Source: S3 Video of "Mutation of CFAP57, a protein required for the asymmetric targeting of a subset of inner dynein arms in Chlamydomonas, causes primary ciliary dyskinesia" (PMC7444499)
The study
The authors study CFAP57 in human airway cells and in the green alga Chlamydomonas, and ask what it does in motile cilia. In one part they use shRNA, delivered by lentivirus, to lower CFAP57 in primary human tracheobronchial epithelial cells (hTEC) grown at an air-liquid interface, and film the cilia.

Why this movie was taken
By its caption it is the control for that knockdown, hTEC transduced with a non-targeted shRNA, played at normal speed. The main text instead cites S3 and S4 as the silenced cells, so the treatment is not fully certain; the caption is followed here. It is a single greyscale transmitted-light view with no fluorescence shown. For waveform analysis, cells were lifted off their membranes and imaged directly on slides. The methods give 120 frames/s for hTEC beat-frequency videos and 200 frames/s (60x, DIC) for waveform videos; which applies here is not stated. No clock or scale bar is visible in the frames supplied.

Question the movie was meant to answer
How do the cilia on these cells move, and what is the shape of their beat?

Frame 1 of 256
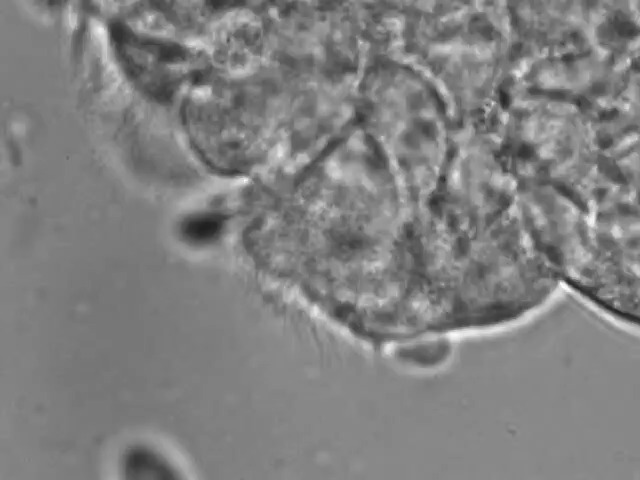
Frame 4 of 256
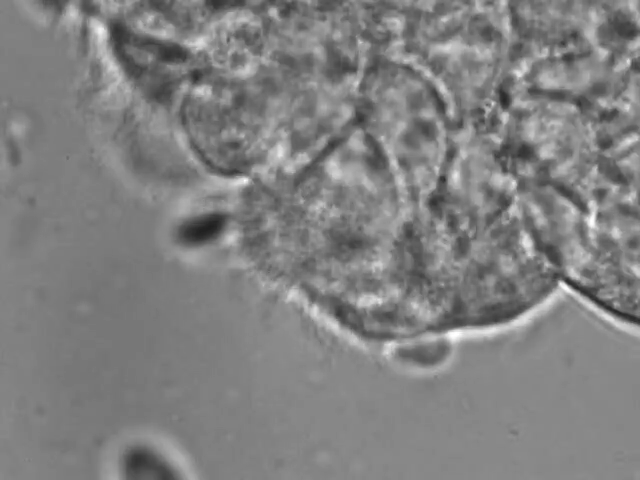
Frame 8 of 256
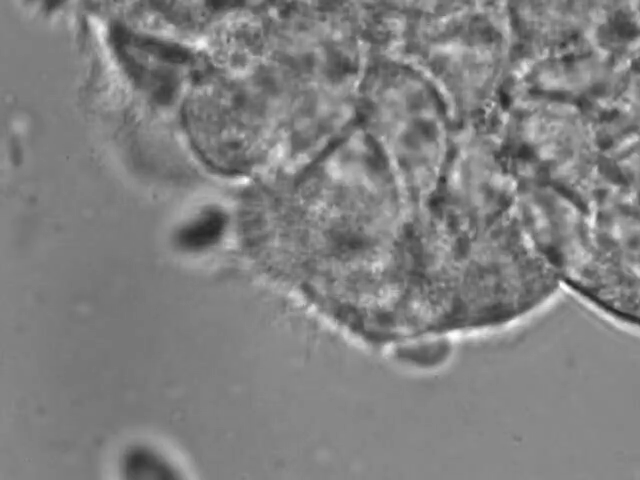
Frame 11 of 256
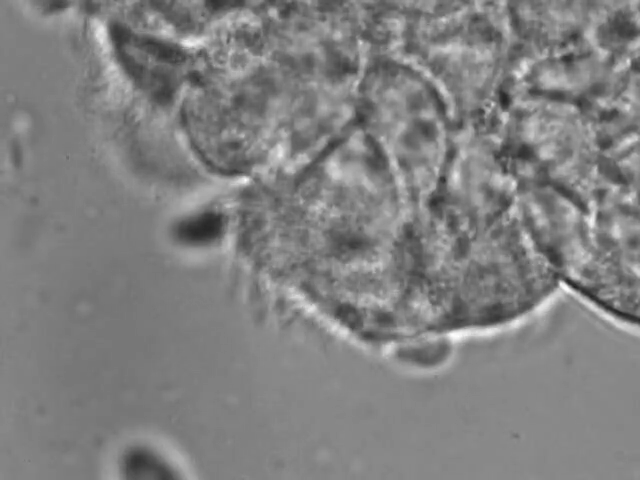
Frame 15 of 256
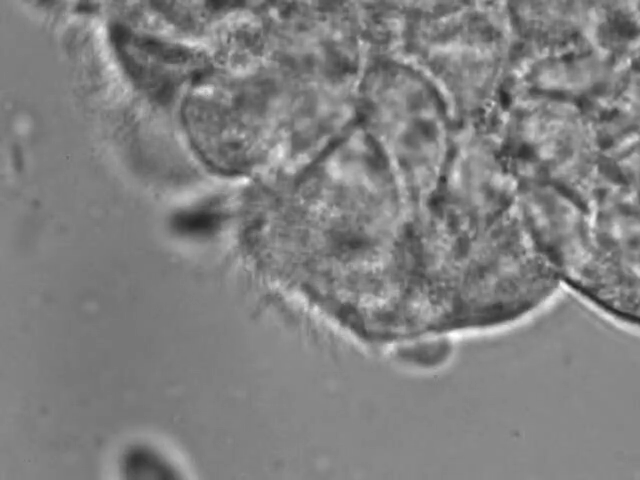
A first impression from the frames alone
The upper cell's patch and the body stay in step while the fringe beside the body drifts away from both. Frames: the patch brightens as the body levels or shifts toward the upper cell, keeping this order from the first beats to the last, about every 13 frames. The fringe next to the body runs at 13.9 frames and drifts. Inference: the body is driven by the upper cell's cilia, or fluid or mechanical coupling links them, although the lower cell's cilia are closer. Coupling that selects a more distant group over the adjacent one needs explaining.

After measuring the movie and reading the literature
Debris sways with a nearby ciliary group
In one film of cultured human airway cells, a dark body rocks at the rate of a beating area that runs unbroken from the upper cell to the body itself, while a neighbouring ciliary fringe beats about 4-5% more slowly, so no long-range selective coupling is needed.

Beside a sheet of cultured human airway cells lies a dark, out-of-focus body that rocks by a few pixels. The first reader saw a bright patch in the upper cell flash in step with it, while the ciliary fringe next to the body kept different time, and asked why a body should follow distant cilia rather than near ones.

What speaks against the claim comes first. There is one body in one recording and no second example. A patch peak falls within three frames of the body's upward extreme in 15 of 19 beats, which chance shifts match 7% of the time. Mean patch brightness is no better locked to body height than signals that merely share its period (p 0.23), and the link is weak in frames 1-64. So 'in step from first to last' is too strong.

The difference from the fringe does hold. Patch and body cycle every 13.2-13.3 frames, the fringe every 13.9. The patch's main component wanders by 0.22 cycle against the body (p 0.03 for the lock), whereas the fringe slips by about 0.86 cycle, and its peaks match only 9 or 10 of 19 body beats. Tissue jitter and file keyframes do not explain this.

The puzzle about distance goes away on mapping. Along a path from the patch, round the blurred tuft outside the upper cell, through the notch between the cells and up to the body, 22 of 26 small boxes move at the body's period and in phase relation with it, against 0 of 81 boxes in still tissue and 0 of 9 in the fringe. The path was chosen after seeing the first map and its lowest boxes overlap the body's halo, so this count describes rather than tests. Four notch boxes right of the body's tracked edge also keep its period in fine texture, and thin streaks lie between body and notch.

The simplest reading is that the body sits in or against the tuft of one ciliary group, and that the patch is the same group seen out of focus. Contact, drive and which cell owns those cilia are untested; a focal stack would decide.

Local frequency patches with local synchrony, and sites sharing a rate by coincidence, are documented in zebrafish nose (PMC9940908). What remains new is one piece of debris marking such a patch. The source paper gives mean beat frequency and waveform, not this. The finding is a fair measurement with an ordinary likely cause.

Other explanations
(a) Fluid drive by the same group without contact, about 13%. For: same period. Against: the body stays in place for 256 frames, and striations lie between it and the notch. (b) Coincidence of two independent groups with nearly equal periods, about 12%. For: beat count p=0.07 and mean-brightness locking p=0.23-0.24; two separated 16-frame sites reach PLV 0.81 with each other. Against: main-component p=0.03, spatial continuity. (c) Long-range coupling that skips nearer cilia (first reader's puzzle), about 3%. Against: 13.3-frame motion is present in the notch right beside the body, so nothing need be skipped; the 13.9-frame fringe lies below the body's lower right. (d) Whole-tissue shake or encoding artefact, about 2%. Against: jitter under 0.35 px, period 12.7-13.0, keyframes every 30 frames.

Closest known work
Nearest: PMC9940908 (opened, passages): zebrafish nose cilia beat in frequency patches, synchronise only locally, cilia of one cell beat at similar frequency, and sites can share a frequency by coincidence. Same: local frequency domains and coherence. Differs: zebrafish in vivo, no debris. What is left as new: only an incidental body marking one such domain in a human airway culture, n=1. PMC4113993 (opened, passages): two Volvox flagella phase-lock through fluid when close, drift when spaced. Same: locking versus drift traces. Differs: isolated cells, controlled spacing. PMC6197291 (abstract only): beads on single tracheal cilia follow the beat. PMC5510807 (abstract only): free beads in flow from nasal cilia, not a body held in place.

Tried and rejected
Whole-tissue jitter and keyframes as the common rhythm. S4 as a repeat (same recording). One rate for the whole upper cell: an adjacent bright patch (x185-215, y45-75) and the lower cell's face run near 16 frames and slip over 2 cycles against the body. PLV alone as proof of locking: still tissue reaches a median of 0.62. Body-halo leakage as the sole source of the notch signal: notch boxes right of the tracked body edge keep 13.3 frames in fine texture, though the halo's outer limit was not measured. S5 block map: many blocks caught harmonics or slow drift, S1/S2 too short (77, 40 frames), not used. Direction of drive from phase lag: not attempted, intensity phase has arbitrary sign.

